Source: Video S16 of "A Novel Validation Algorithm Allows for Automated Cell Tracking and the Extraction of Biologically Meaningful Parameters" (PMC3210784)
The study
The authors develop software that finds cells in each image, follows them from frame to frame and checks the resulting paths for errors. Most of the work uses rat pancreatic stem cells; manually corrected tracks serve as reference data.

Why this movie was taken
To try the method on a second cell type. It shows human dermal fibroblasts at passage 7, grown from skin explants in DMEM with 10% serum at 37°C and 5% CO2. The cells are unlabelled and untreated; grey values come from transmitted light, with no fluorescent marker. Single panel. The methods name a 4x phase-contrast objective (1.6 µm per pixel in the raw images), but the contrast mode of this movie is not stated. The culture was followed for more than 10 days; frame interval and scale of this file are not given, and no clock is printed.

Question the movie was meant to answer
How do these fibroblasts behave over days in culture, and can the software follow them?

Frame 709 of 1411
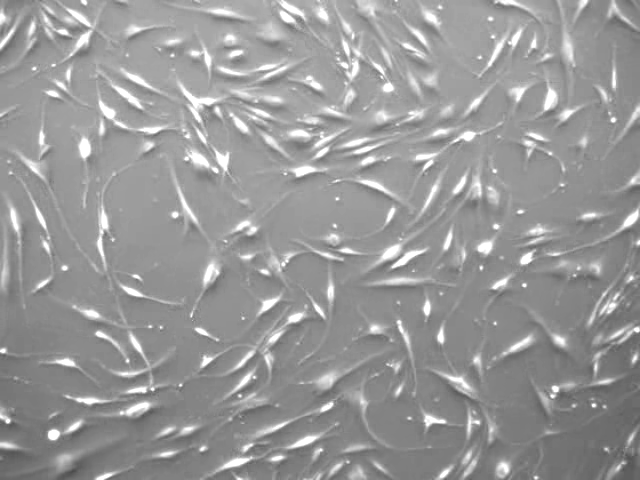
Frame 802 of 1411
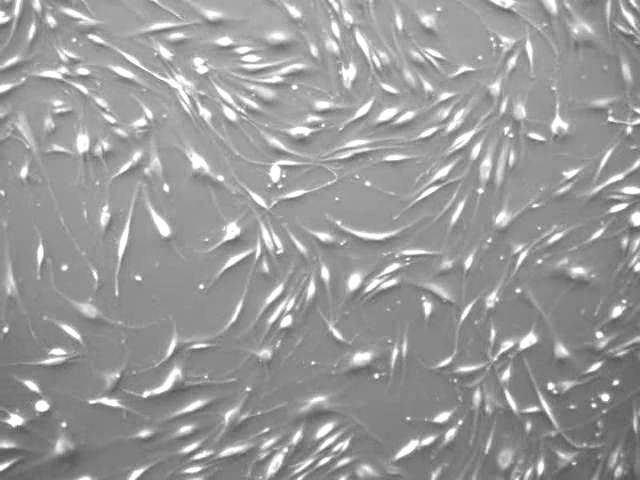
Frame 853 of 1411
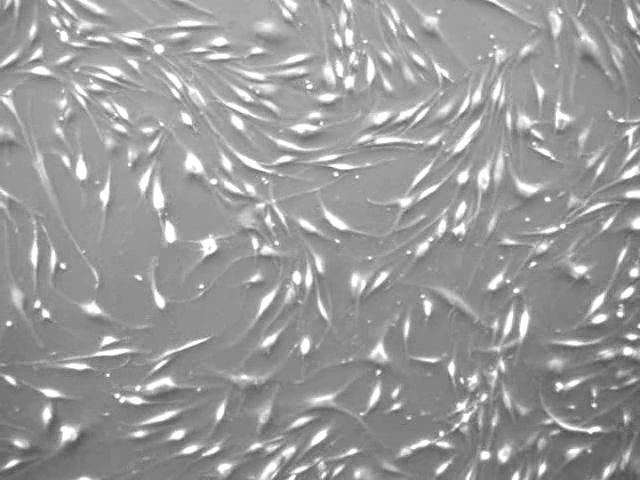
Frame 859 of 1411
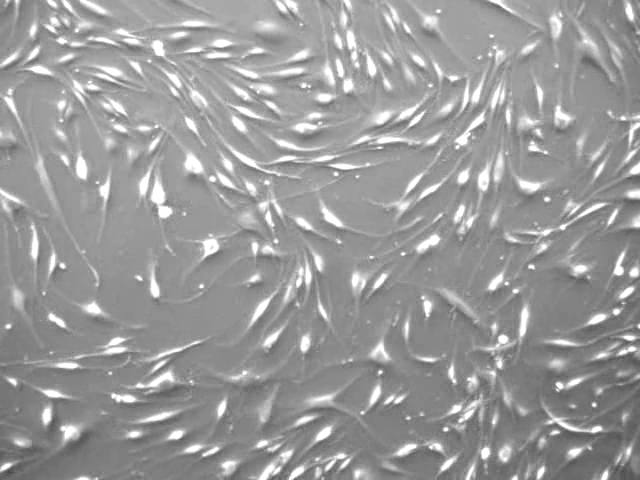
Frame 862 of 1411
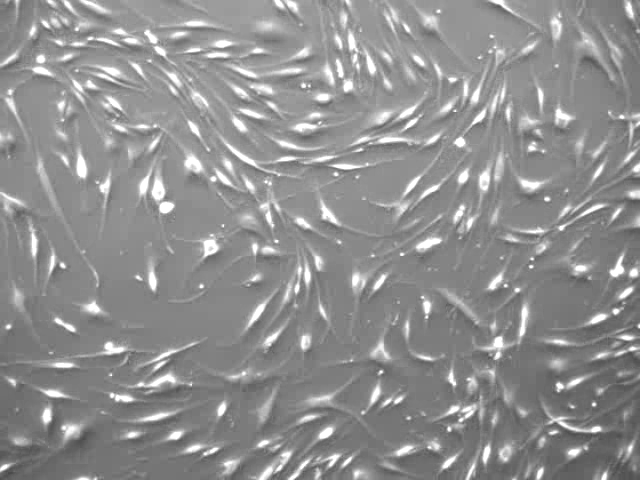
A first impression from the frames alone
Two long-rounded cells have similar dwell times but opposite fates. Isolated early divisions go from rounding to two bodies within about a dozen frames. The lower-left cell stayed round for some 200 frames and respread as one spindle. The upper-right cell stayed round or compact for a broadly similar period, then gave two unequal bodies, one of which crawled away. Prolonged mitosis can end in slippage to a single polyploid cell or in a late, sometimes unequal, division, so both fates could come from one arrest. Weak adhesion or stress could equally explain the first, and blebbing could mimic the start of the second.

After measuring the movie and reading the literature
Long-rounded fibroblast respreads singly; the pairing fails
One skin fibroblast stayed ball-shaped for about 216 frames and then flattened again as a single cell, but the cell paired with it was a larger, attached, compact cell that pulled in and divided within about 20 frames.

What cannot be tested comes first: the cells are unlabelled and saturated, so chromatin and ploidy are unknown, the frame interval is not stated, and Figure S2 could not be opened.

A dividing fibroblast normally pulls in its arms, becomes a bright ball, splits and flattens as two. The first reader saw two cells take far longer, end differently, and suggested one arrest with two fates. One cell holds up; the pairing does not.

The lower-left cell is a bright spindle at frame 589 and a ball at 592. It remains a sphere of about 80-90 pixels, elongates at 808-811 and becomes one spindle. No sister or later division was seen. At 718-736 another cell touched it, balled up and left, so identity is likely but not proven.

The upper-right cell is larger, 141-188 pixels, and attached. Its outline was near circular for about 100 frames, and my detector called it a sphere at times, which favours the first reader. But it had a grey centre before 898, attachments before division, and retracted only at about 1102. Two bodies of 147 and 65 pixels followed by 1120. A compact cell in Video S15 stayed so for over 400 frames without dividing.

In a selected set read by eye, 0 of 5 spheres lasting about 57 frames or more were seen to divide, whereas 6 of 8 lasting 24 frames or less gave two bodies. One long outcome was lost in a cluster, one long sphere may have had a sister, and one shrank and vanished. Clear single-cell respreading was seen in three cells: the reported one, another here (about 115 frames) and one in S18 (about 18). So no long sphere supports opposite fates; but long dwell and failure to divide do go together, which leaves slippage open.

My preferred reading for the first cell is weak adhesion with late reattachment (about 55%); slippage is about 25%. The movement evidence is weak: only one dividing sphere was measured, other short-lived spheres also drift, and the second long sphere here moved little. Brightening before rounding favours mitosis. Interphase rounding that resembles mitosis is known, as is slippage in primary fibroblasts with spindle drugs or activated Ras. The source text passages found do not mention either event. What remains new is one cell with one long round phase, cause untested.

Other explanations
1. One arrest with two fates (first reader): about 3%. Needs two long spheres with opposite fates; 0 of 5 long spheres divided, and the upper-right cell was larger and attached.
2. Mitotic arrest then slippage, lower-left cell only: about 25%. For: pre-rounding brightening, single exit, no later division seen, and long spheres not dividing (0 of 5). Against: untreated cells and an extreme duration. Needs a DNA marker; cannot be tested here.
3. Failed cytokinesis, or a daughter that stays round after division: about 7% for this cell; no sister seen at 592-601. It may fit S15 898-961, where a second smaller ball appears at 901.
4. Identity swap at 718-736: about 10% (overlaps the others); would split the dwell into about 130 and 80 frames.
5. Light or medium stress: a possible cause of (a), untested. The 862-865 brightness jump in all four movies comes afterwards.

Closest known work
Nearest: PMC4562906 (opened by keyword): primary human fibroblasts with activated Ras show spontaneous extended mitotic arrest and slippage, seen only in induced cells; cytokinesis failure also in controls. Same: undivided exit. Differs: oncogene, nuclear label. 
PMC10165398 (opened): interphase cells round on de-adhesion, resemble mitotic rounding and can respread. Same mechanism as my preferred reading; differs: Accutase. 
PMC9520339 (opened): mitotic arrest under spindle drugs, primary fibroblasts slip in 60-80%. Differs: drug. 
PMC6053425 (opened): dermal fibroblasts in phase contrast; mitotic duration and cytokinesis failure rise with donor age. No long sphere in the passages read. 
PMC3730083 (opened): drug-induced tetraploids. 
PMC7614879: abstract opening only. 
Left as new: only that one untreated dermal fibroblast stayed spherical about 216 frames and respread singly; its cause is unknown.

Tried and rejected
Automatic sphere detection in four movies finds short divisions but fragments long tracks and flags compact attached cells, including the upper-right one, so its histogram is not a dwell distribution. S15 898-958 motion discarded: the tracker changed object. Sphere area does not separate dividing from other spheres. Interior texture unusable where saturated. S18 'spheres' at (395,104) and (186,173) are compact, often polygonal cells. S17 514-529: a second grey body beside it at 532-541 leaves the outcome unclear. S15 682-796: already bright when first viewed and ends in a cluster. My earlier statement that fates form a continuous spread unrelated to dwell is withdrawn. No kept frame is a duplicate.

